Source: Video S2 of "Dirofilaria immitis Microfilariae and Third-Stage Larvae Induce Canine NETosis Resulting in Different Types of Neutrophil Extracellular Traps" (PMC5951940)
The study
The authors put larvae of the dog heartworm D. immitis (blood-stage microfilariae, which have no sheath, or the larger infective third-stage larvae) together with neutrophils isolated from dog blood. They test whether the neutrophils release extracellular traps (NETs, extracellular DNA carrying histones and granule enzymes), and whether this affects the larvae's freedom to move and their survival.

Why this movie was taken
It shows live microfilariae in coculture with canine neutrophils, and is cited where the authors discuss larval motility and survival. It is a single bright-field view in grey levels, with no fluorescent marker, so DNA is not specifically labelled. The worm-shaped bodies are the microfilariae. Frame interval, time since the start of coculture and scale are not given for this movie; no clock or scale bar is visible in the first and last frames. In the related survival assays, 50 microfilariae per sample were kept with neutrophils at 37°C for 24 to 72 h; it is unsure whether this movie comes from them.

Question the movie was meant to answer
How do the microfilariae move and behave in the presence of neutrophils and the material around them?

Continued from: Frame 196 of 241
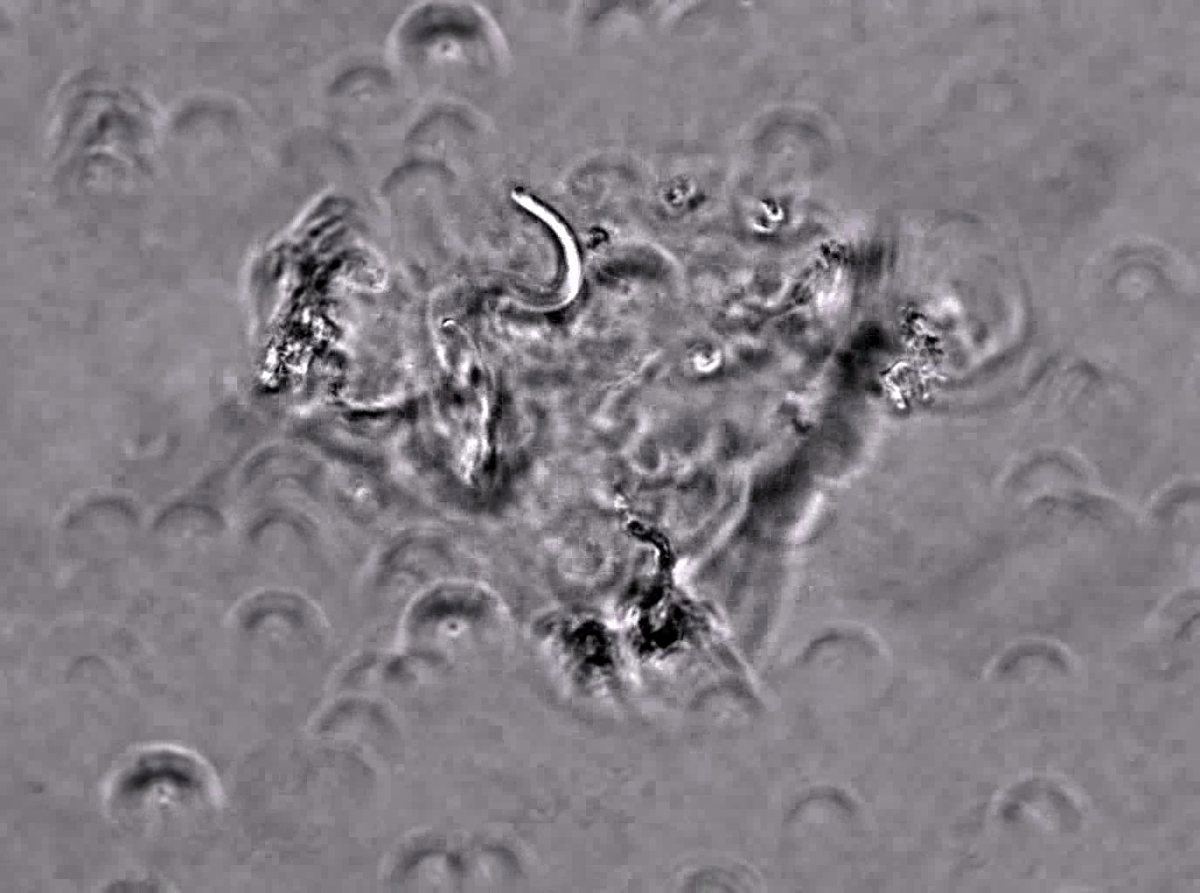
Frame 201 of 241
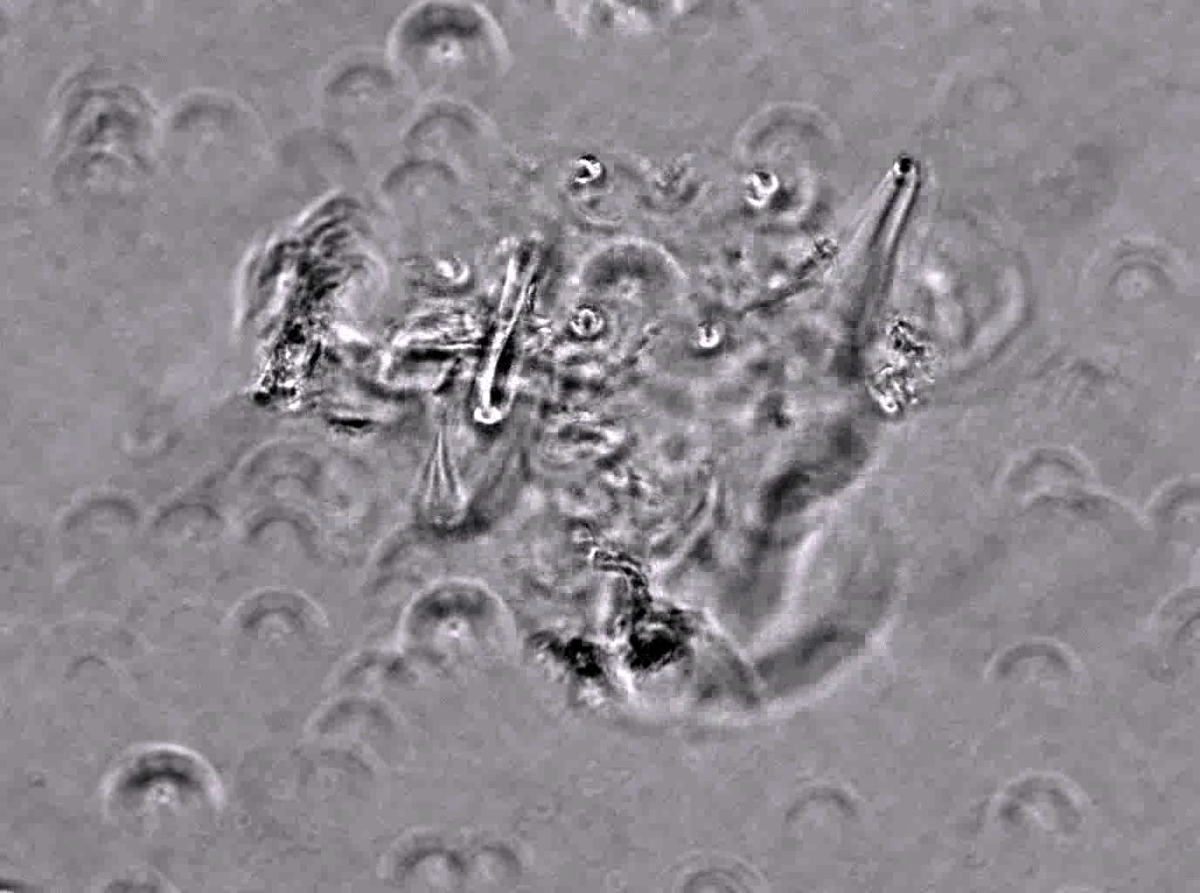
The larva beside the large clump is still muscularly active and still held in place. Its curl tightens, then it is abruptly a straight, blunt-ended rod lying across the strands from the clump, with another fold out of focus below. That switch comes in one step while distant cells stay put, so unrecorded time may hide the stroke between. Strands now meet the rod from both sides at one level, which revives the collar reading, though they may only pass over or under it. The rod's lower end then draws back toward these strands while they barely move, fitting a body sliding through a loose hold, or tilting.

The second larva now sends a slender tip past the frayed tuft and bows its remaining body widely, finally around the dark aggregate. The tuft shifts little, so it does not stop that reach.

The strand on the aggregate bends toward the first larva and the strand at the clump's base shortens, while granular cells in the web are rearranged; this fits redistributed tension or stirring. NETs remain unproven.

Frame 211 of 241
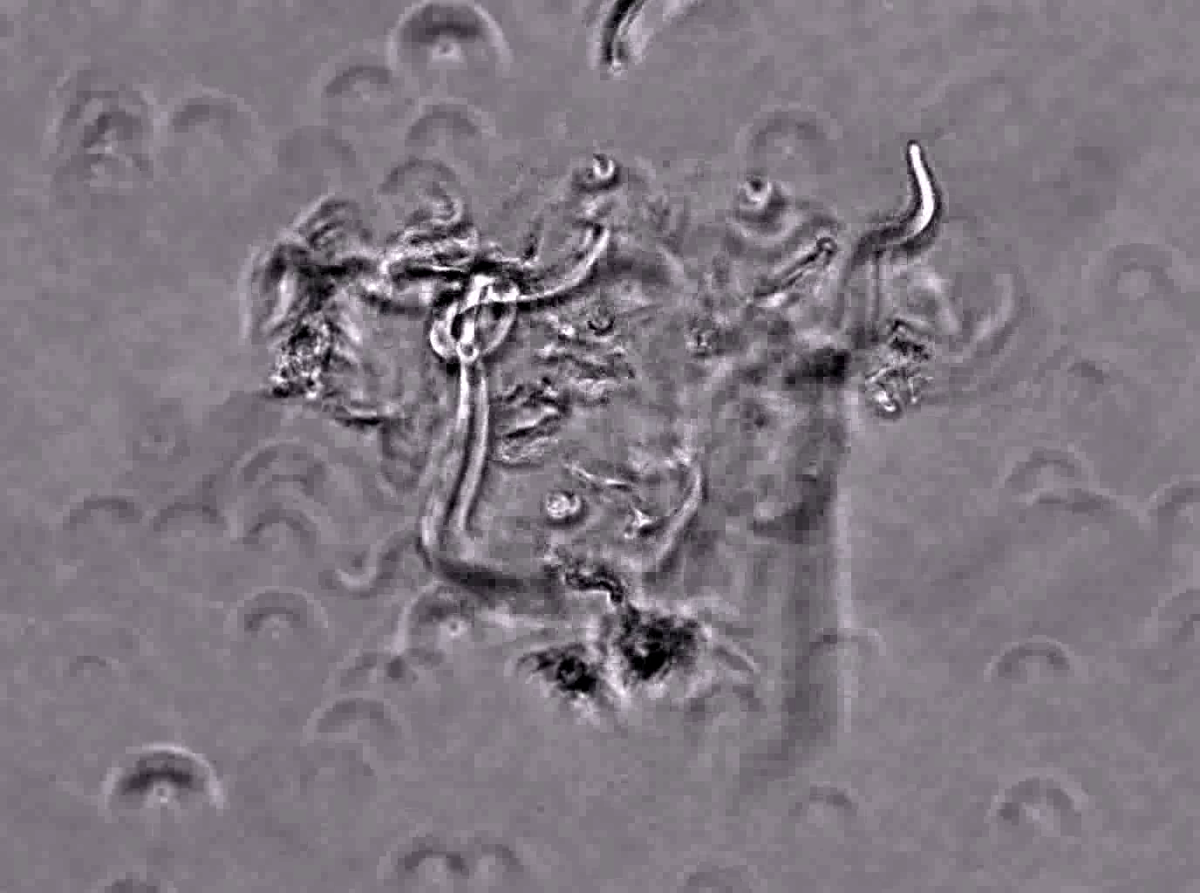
The microfilaria beside the large clump is still strongly motile, and has now wound itself into a loop at the clump's strands without getting free. The rod opens into a narrow hairpin, then a small ring, so the "blunt end" I described was probably a fold. Its lower part, ending in a slender tip, swings away, then extends long and straight before bending against the dark aggregate. The ring persists while its upper arm sweeps out toward a granular cell. A body crossing itself this way can redeploy both ends yet gain no distance; the strands could hold the loop, but active coiling alone could also make it. The strands shift with the ring while distant cells stay put, supporting mechanical linkage.

The second larva straightens from around the aggregate and finally throws its slender tip into an S. The frayed tuft barely moves, so it offers little restraint.

The worm segment beyond the mass reaches further inward and bends independently, strengthening the case for a third larva. NETs remain unproven.

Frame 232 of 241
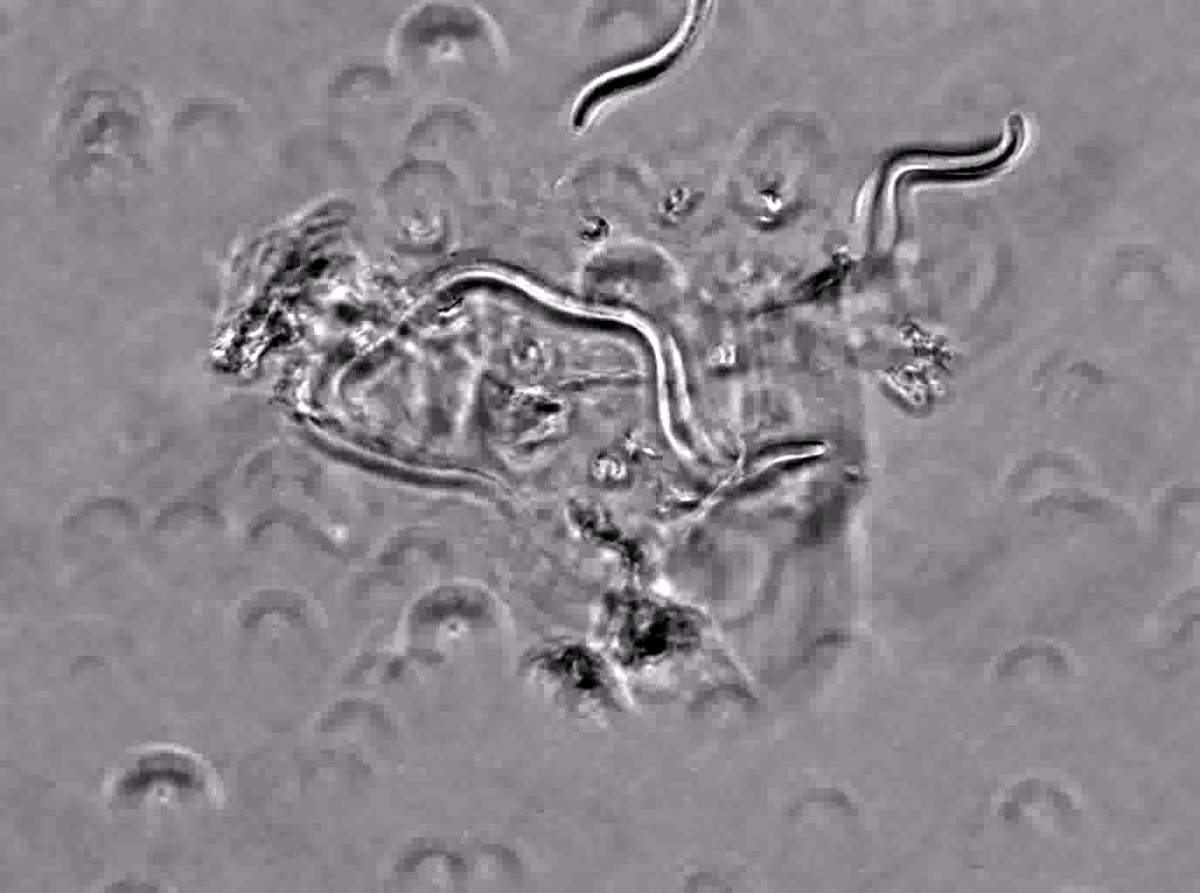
The microfilaria beside the large clump is still strongly motile and spreads most of its length across the web without leaving it. Its ring opens quickly, so the strands did not lock the loop closed as I had allowed; active coiling is enough to explain it. The freed arm sweeps into a broad arch toward the second larva, while strands from the clump cross the other limb, keeping a loose hold plausible there. The arch narrows and widens, then its clump-side limb folds sharply as the clump swings outward. Distant cells stay put, so the larva is probably pushing on linked material.

The arch's far limb stays near a pale strand in the web's centre, possibly a second sticky contact. Finally a short, slender rod appears beyond that strand, perhaps this larva's tip turned sharply, or another worm's.

The second larva alternates between straight and S-shaped reaches, with its frayed tuft shifting little. The worm beyond the mass extends further into view as a separate sinuous body, firmly supporting a third larva. NETs remain unproven.

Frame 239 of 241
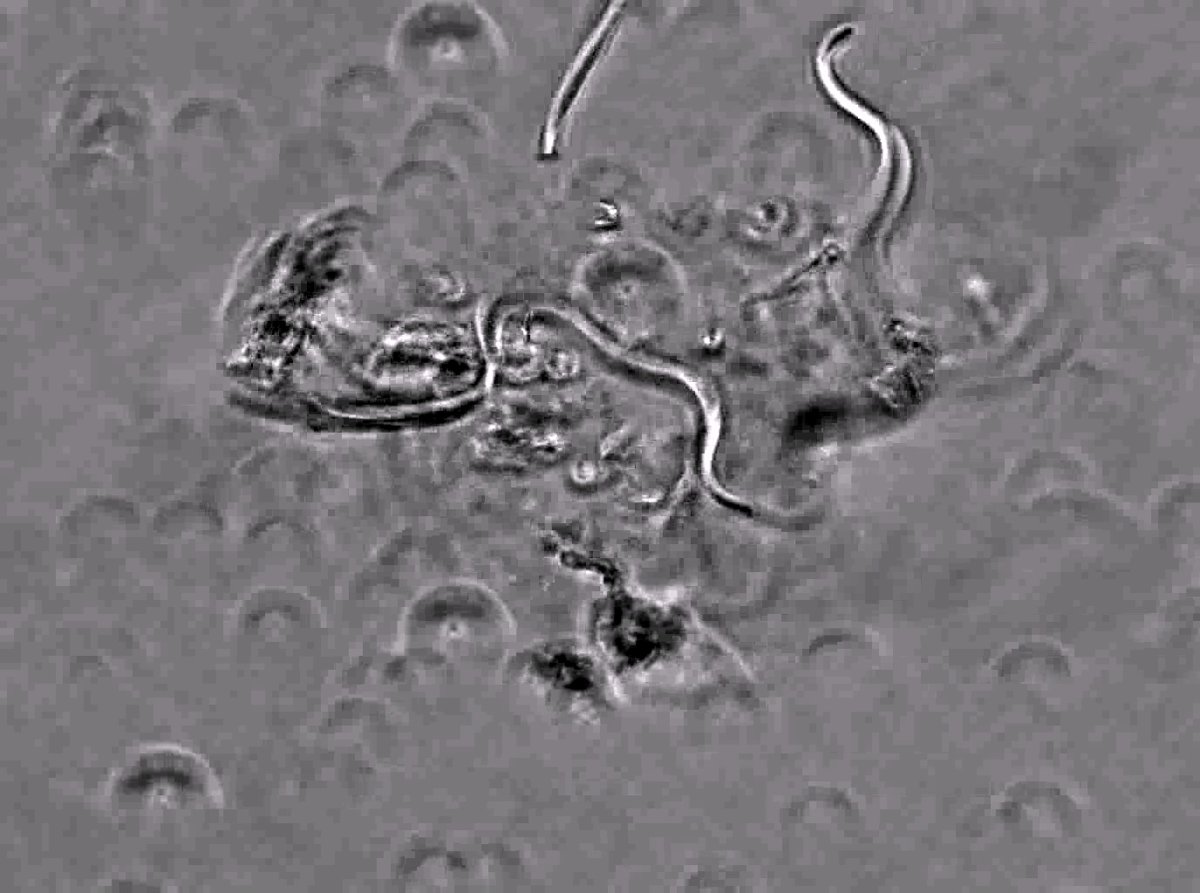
The larva beside the large clump is still strongly motile at the end of the movie, and it redistributes its bends without gaining distance. Its broad arch narrows to a tall one, then collapses as the far limb swings out toward the second larva, while the clump-side part folds into a tight loop among the strands. The rod I was unsure about is this larva's own end, which runs on past the central pale strand and finally seems to thin where it leaves focus, so head and tail cannot be told apart there.

That strand lies across the flank, parts slightly from it, then meets it again at the new bend while the dark aggregate stays put, so the contact is weak or intermittent rather than a firm hold. The clump's lower edge is reshaped around the fold, supporting linked, yielding material.

The second larva reaches out of view and returns as an S, its blurred part swinging from below the frayed tuft to beside it; the third straightens inward, its tip now close to the outermost granular cells of the mass. Muscle activity clearly persists, but NETs and later survival remain undetermined.

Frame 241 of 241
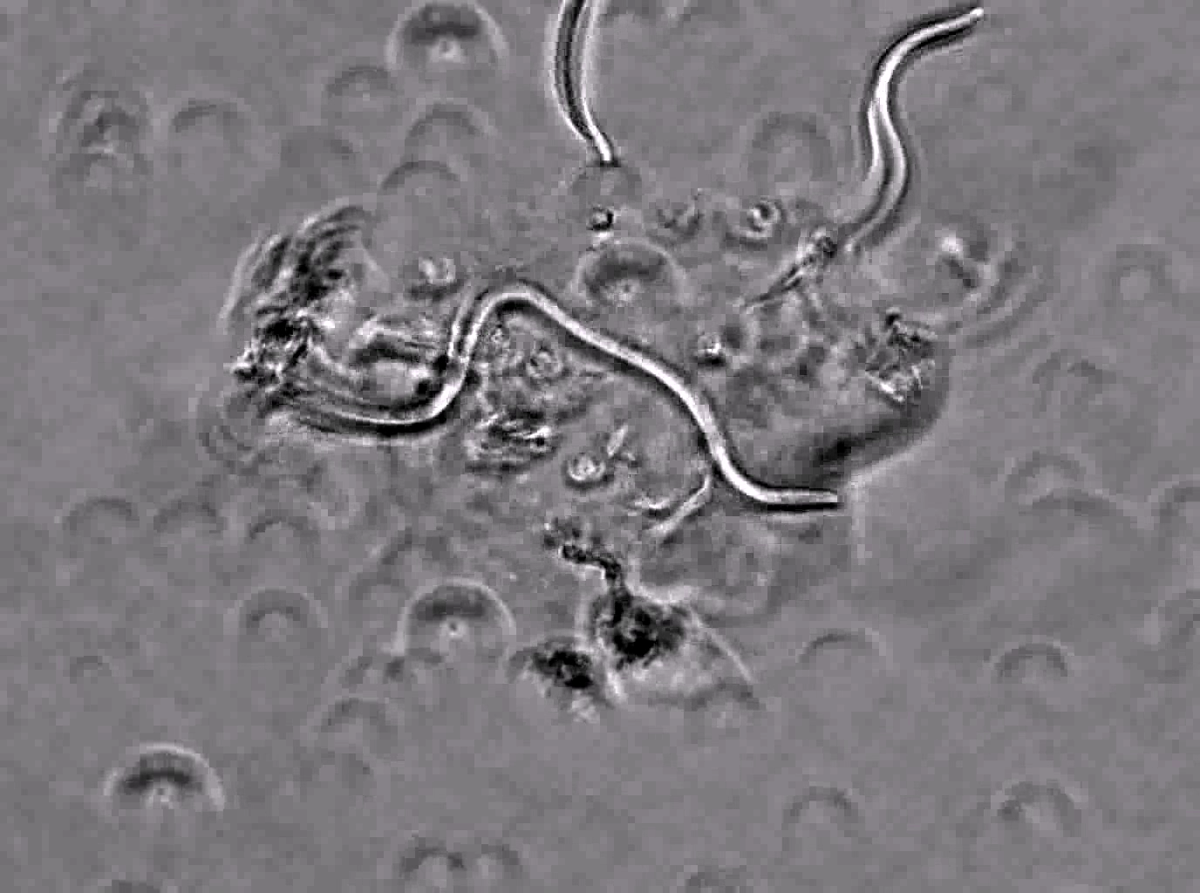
All three larvae are still actively bending as the movie ends, and neither of the two in the web has left it. The larva beside the large clump relaxes its tight fold among the strands into a shallow S, and its bend near the central pale strand opens as the free end swings up toward the second larva's blurred part. Muscle activity has probably switched sides along the body, lengthening its reach without travel. The pale strand still meets the flank, and its upper end follows the moving bend while the dark aggregate stays put, making weak adhesion there somewhat more likely, though overlap or fluid drag could do the same. That larva's end, now in focus, looks blunt rather than drawn out.

The second larva swings its upper tip outward, with its frayed tuft barely moving. The third, most of it still out of view, pushes its tip further in until it lies just short of the outermost granular cell. It has not visibly joined the web, so only the first two can be called locally confined. NETs and their effect on survival remain unproven.

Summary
*Dirofilaria immitis* microfilariae swim by contracting body-wall muscle on alternate sides against a pressurised body. Here that muscle stays active throughout, but in the two larvae caught in the web it produces posture changes rather than travel. At frame 1 they lie among clumps, strands and granular cells, probably neutrophils. By frames 33–63 they coil, hairpin and reach almost to full length without leaving. Around frame 76 a stroke lifts the dark masses toward the web's centre and they partly fall back; by frame 108 the clump and strands have shifted while distant cells stay put, which suggests soft, linked material. A small dark mass is drawn in against the larger one by frame 123. Frames 133–138 suggest the body slides lengthwise through a loose hold. From about frame 146 a third larva shows at the margin, and by frame 241 its tip has advanced close to the mass. All three are still bending at the end. The network could be NETs, cell debris or both, because DNA is unlabelled. Frame interval is unknown and the file repeats pictures regularly, so beat rate and elapsed time cannot be given, and brief still spells are not rest.

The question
The movie answers this partly. It clearly shows vigorous, sustained motility: coils, hairpins, S-waves and long reaches (frames 33, 93, 211, 241). It also shows that the two original larvae gain no lasting distance and keep working beside the same material. Strands and clump edges move with strokes while outlying cells do not (frames 76, 108, 147), so physical tethering is likely. The hold is loose, since ends come free and bodies probably slide. Without larvae free of neutrophils or DNase treatment, confinement cannot be assigned to NETs. In the same study's DNA-stained movie of a third-stage larva, stained strands and cell clumps adhere along the worm, so a DNA web is plausible here, but that is another stage and preparation. Continued movement shows viability during filming, but says nothing about later survival. With *Brugia malayi* microfilariae, human neutrophil NETs capture but do not kill [PMC5234842].

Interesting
First, the web yields, partly recoils (frames 76–90, 147–158) and also slowly gathers: the gap between the two dark masses shrinks from about 13% of a larva's length at frame 43 to about 5% at frame 120. Elastic tethering might dissipate swimming strokes, while repeated strokes compact the net. I am moderately sure of the linkage, less of the elasticity, as stirred fluid could contribute. Tracer beads and DNA dye, before and after DNase, would separate these.

Second, the larvae's visible cuticle is mostly free of attached cells (frames 138, 241), and the tip repeatedly slid past a granular cell that rode near it (frames 174, 188). Restraint may depend more on extracellular strands than on cell adhesion. I have low to moderate confidence, as defocused parts could carry cells. In *B. malayi* cocultures without serum, DNase almost abolished neutrophil attachment [PMC5234842], so strands and cell attachment may not be independent. Staining DNA, elastase and neutrophil membranes in 3D would test it.

Third, the larva without visible attachment moves its tip inward by more than a quarter of a larva's length (frames 172–241), while the two in the web gain nothing. That contrast fits tethering, and suggests larvae can join an existing mass by their own swimming. But most of this larva is out of view and may only be extending from an anchor elsewhere, so this is speculative. Filming from first contact, with live versus immobilised larvae, would show whether movement builds the web.

